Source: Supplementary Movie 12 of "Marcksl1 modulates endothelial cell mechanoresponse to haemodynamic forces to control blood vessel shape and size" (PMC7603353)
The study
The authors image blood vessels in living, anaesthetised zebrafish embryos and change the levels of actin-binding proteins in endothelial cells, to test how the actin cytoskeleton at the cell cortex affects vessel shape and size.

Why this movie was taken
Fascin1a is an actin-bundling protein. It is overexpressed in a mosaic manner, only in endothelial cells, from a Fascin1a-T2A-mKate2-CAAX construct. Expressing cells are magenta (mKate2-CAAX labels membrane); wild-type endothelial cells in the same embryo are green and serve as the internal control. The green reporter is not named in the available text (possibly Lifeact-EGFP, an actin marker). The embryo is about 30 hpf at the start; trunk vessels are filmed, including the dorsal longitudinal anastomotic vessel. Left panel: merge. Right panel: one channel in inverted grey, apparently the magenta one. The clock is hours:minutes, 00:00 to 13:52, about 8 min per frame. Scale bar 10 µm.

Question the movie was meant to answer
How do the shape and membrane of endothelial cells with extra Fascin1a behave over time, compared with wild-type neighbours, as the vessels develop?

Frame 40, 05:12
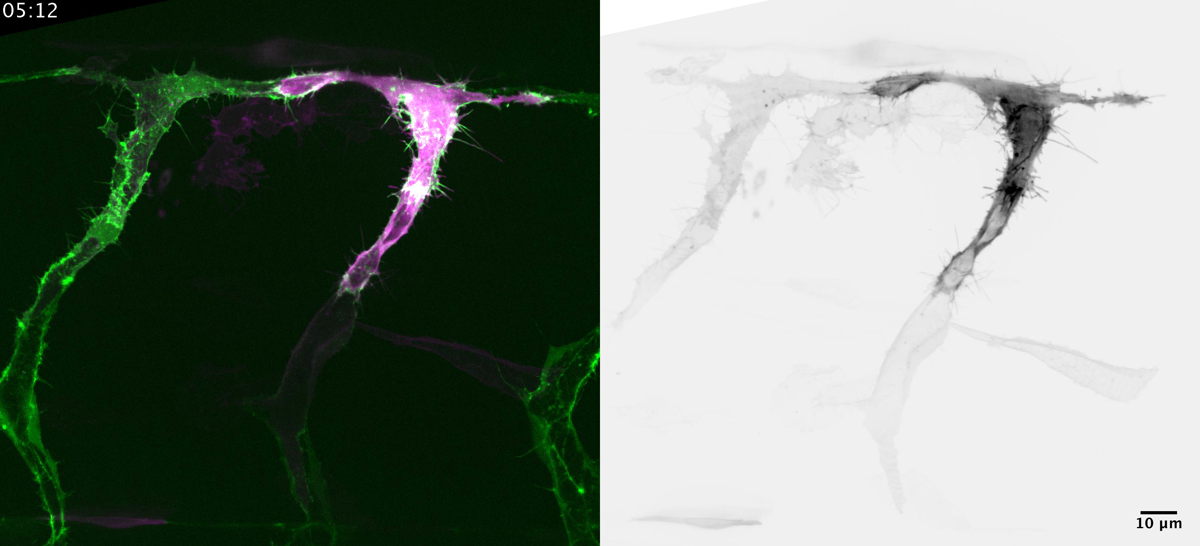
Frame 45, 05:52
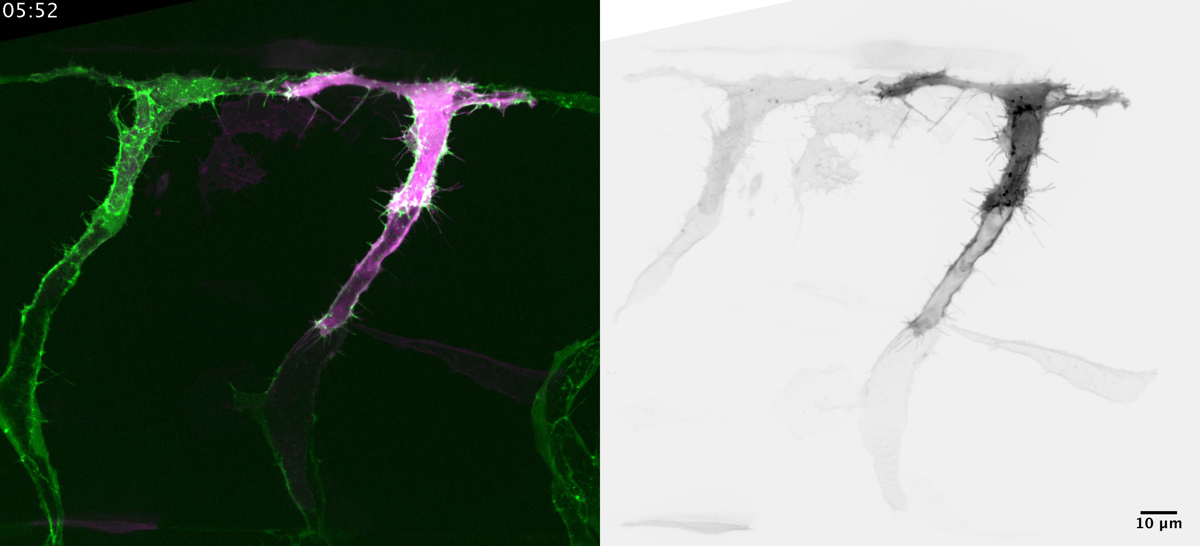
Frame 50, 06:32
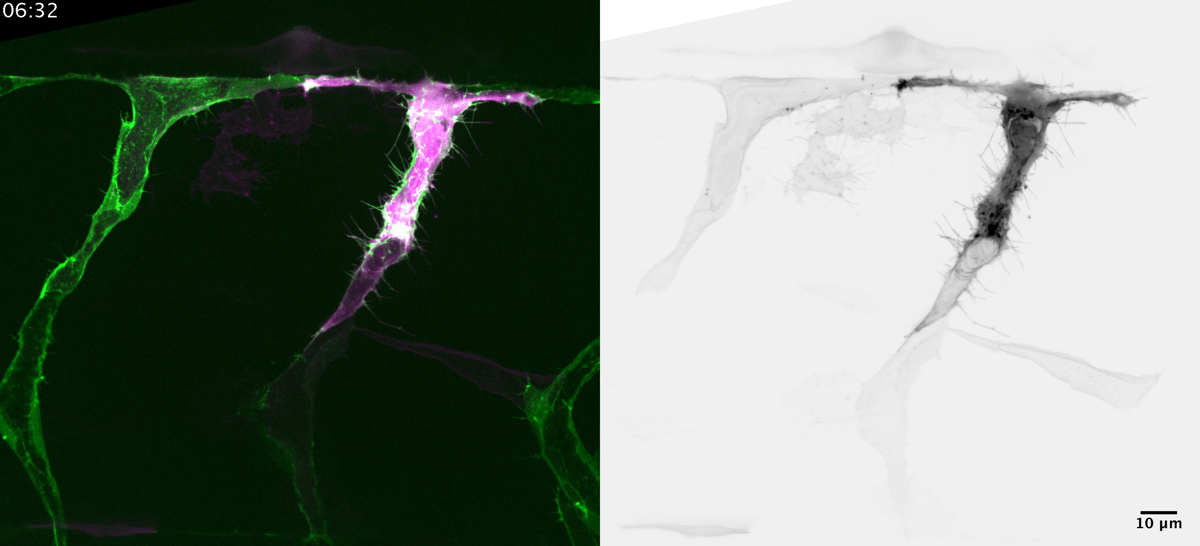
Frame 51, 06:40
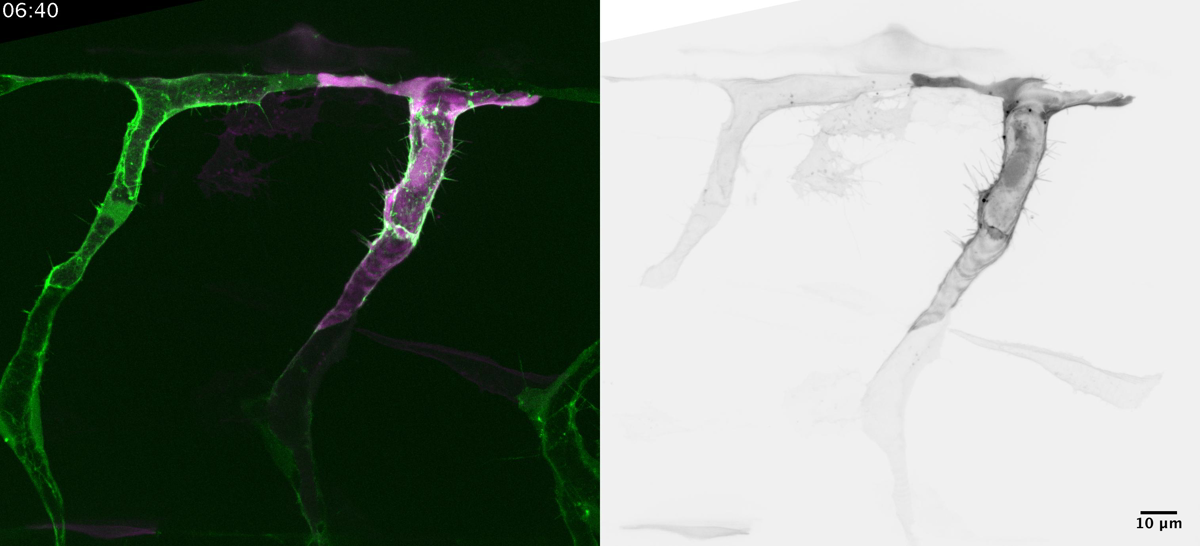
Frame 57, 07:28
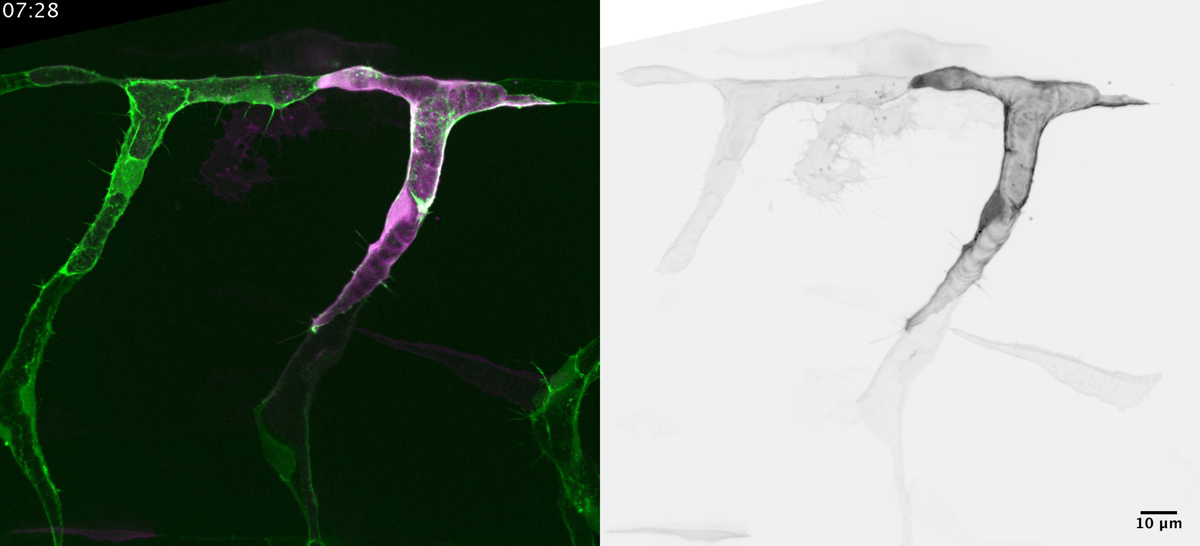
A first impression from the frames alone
Three vessel segments of different genotype hollow out and smooth within about 16 min, and most filopodia go with them. Seen: the neighbour turns smooth and dim-cored at 06:32, the expressing stalk opens at 06:40, and the wild-type DLAV segment opens by 06:48. Before this the stalk bristles; by 07:04–07:28 it is nearly bare. Known: lumens in these vessels can be driven by blood pressure. Inference: a shared hydraulic event passes along the network, and the rise in wall tension may itself switch filopodia off, regardless of Fascin1a level. The order (low expresser, high expresser, wild type) argues against a genotype delay. Developmental maturation could instead drive both smoothing and opening, and 8 min sampling cannot order them inside a segment.

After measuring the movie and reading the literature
One vessel stretch sheds filopodia on opening
In one zebrafish embryo, neighbouring stretches of new blood vessel hollow out within about 8–16 minutes, and one strongly Fascin1a-expressing stretch then loses nearly all its finger-like filopodia, while the two adjoining low-expressing stretches keep many of theirs.

As trunk vessels form, endothelial sprouts bristling with filopodia meet dorsally, join, and hollow into perfused tubes. The first reader proposed that three segments of different genotype opened together and dropped their filopodia together, perhaps because rising wall tension switched filopodia off. Flow, pressure and tension cannot be tested here: there is no luminal dye, no stopped heart and only one embryo.

What is seen is an opening of 3 of 3 named segments within one or two frames. The left branch is hollow at frame 50, the bright stalk and the intervening dorsal vessel at 51. Stalk magenta falls 137.5 to 81.3 in one frame and width rises 31.8 to 44.0 px in two; background and muscle signals are steady.

Abrupt filopodia loss holds in 1 of those 3. In the upper bright stalk density falls from 6.4 to 1.0 per 100 px of outline, in both membrane and actin channels. The left branch falls part-way (3.6 to 2.0), beginning before it opens, and the dorsal vessel does not fall on opening; its largest fall is about 2.4 hours later. Nor are there three genotypes: the dorsal segment carries nearly the same low magenta as the branch, about ten times that of the lower vessel of equal green brightness at frame 46. The 'regardless of Fascin1a level' argument fails.

Two detectors place the stalk's loss one frame after opening, one places it in the same frame, and a smaller fall came two frames earlier. The lower stalk, already hollow from about frame 33, drops from 9 to 1 as the segment above opens, but it had dipped locally before, partly recovers, and shows no fall in green. Width does not predict fewer filopodia before opening, though it does in two of five bins afterwards. So neither connection nor stretch is established.

None of 3 other movies repeats it: a lumenised Marcksl1a sprout loses filopodia over hours, the overview is too coarse, and older open vessels keep filopodia.

The paper uses this movie for blebs and lumen width and plots filopodia falling from one to two days. The nearest published result is pressure inhibiting endothelial protrusion in wounds; pressure-driven lumen joining is also known. What is left is one well-timed example, in one segment of one embryo. Dye filming at sub-minute intervals with the heart stopped and restored would test the cause.

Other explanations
(a) Wall tension switches filopodia off (0.15). Untested directly; width is only a proxy. Against: before opening no bin shows a significant negative width-density relation (Spearman -0.15 to +0.46); lower stalk narrows 25.5 -> 19.7 px (frames 51-54) without prompt regrowth. For: lower-stalk filopodia sparse while distended at frames 34-38 (1,2,1,2,2), back at 39 (11); after opening two of five bins do correlate negatively (-0.33, p=0.014; -0.40, p=0.003). Frame 50 is distended and bristling. (b) Developmental maturation (0.2), the best account of the left branch and DLAV: wild type falls 23.1 -> 9.8 filopodia per 100 µm from 1 to 2 dpf (Fig. 5b). Alone it does not readily explain the upper stalk's fall within two frames. (c) A thick cell spreading into a sheet absorbs filopodial membrane (0.1); fits the intensity drop; not separable here. (d) Focus, gain or detection artefact for the upper stalk (<0.05): controls stable, membrane and actin agree in a check, and it is plain by eye. (e) Fascin1a level sets the speed of loss: one bright vessel against one low-expressing vessel, cannot tell.

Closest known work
Nearest: PMC9098626 (passages opened): flow-driven intraluminal pressure stretches endothelial cells and inhibits actin polymerisation and vessel elongation in injured zebrafish vessels and on-chip sprouts. Same: pressure opposing endothelial protrusion. Differs: wound setting and leading edge, not filopodia at first lumen opening. PMC11564304 (passages opened): DLAV lumens join by blood pressure (type I) or coalescing pockets (type II), about 32 hpf; covers the opening, filopodia not followed through it. PMC8977097 (passages opened): reduced flow impairs DLAV lumenisation and, with svep1 loss, expands apelin+ tip cells. PMC11841990 (abstract only): hydrostatic pressure aids tip-cell migration. PMC7603353 (source): filopodia decline from 1 to 2 dpf. Left as new: only the frame-by-frame timing of filopodia loss against lumen opening, in one segment.

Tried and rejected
A check top-hat protrusion area: swamped by dim walls in green; its upper-stalk timing (gone at 51) conflicts with a check. A check contour count: mask closing swallowed filopodia, and green followed wall texture; left branch 1.03 -> 0.51 and DLAV 1.17 -> 1.07 -> 1.31 agree in direction with a check. A check width coupling: before opening no negative relation (bin 1 +0.46, p=0.026; frame differences in bins 2 and 4 positive, p=0.02 and 0.007); after opening bins 1 and 4 negative. Five bins, several tests, uncorrected. Left ISV collapse as reverse test: masks fail. Movie 1 as wild-type repeat: unresolved. Withdrawn from my first report: that the lower stalk 'stays bare'.

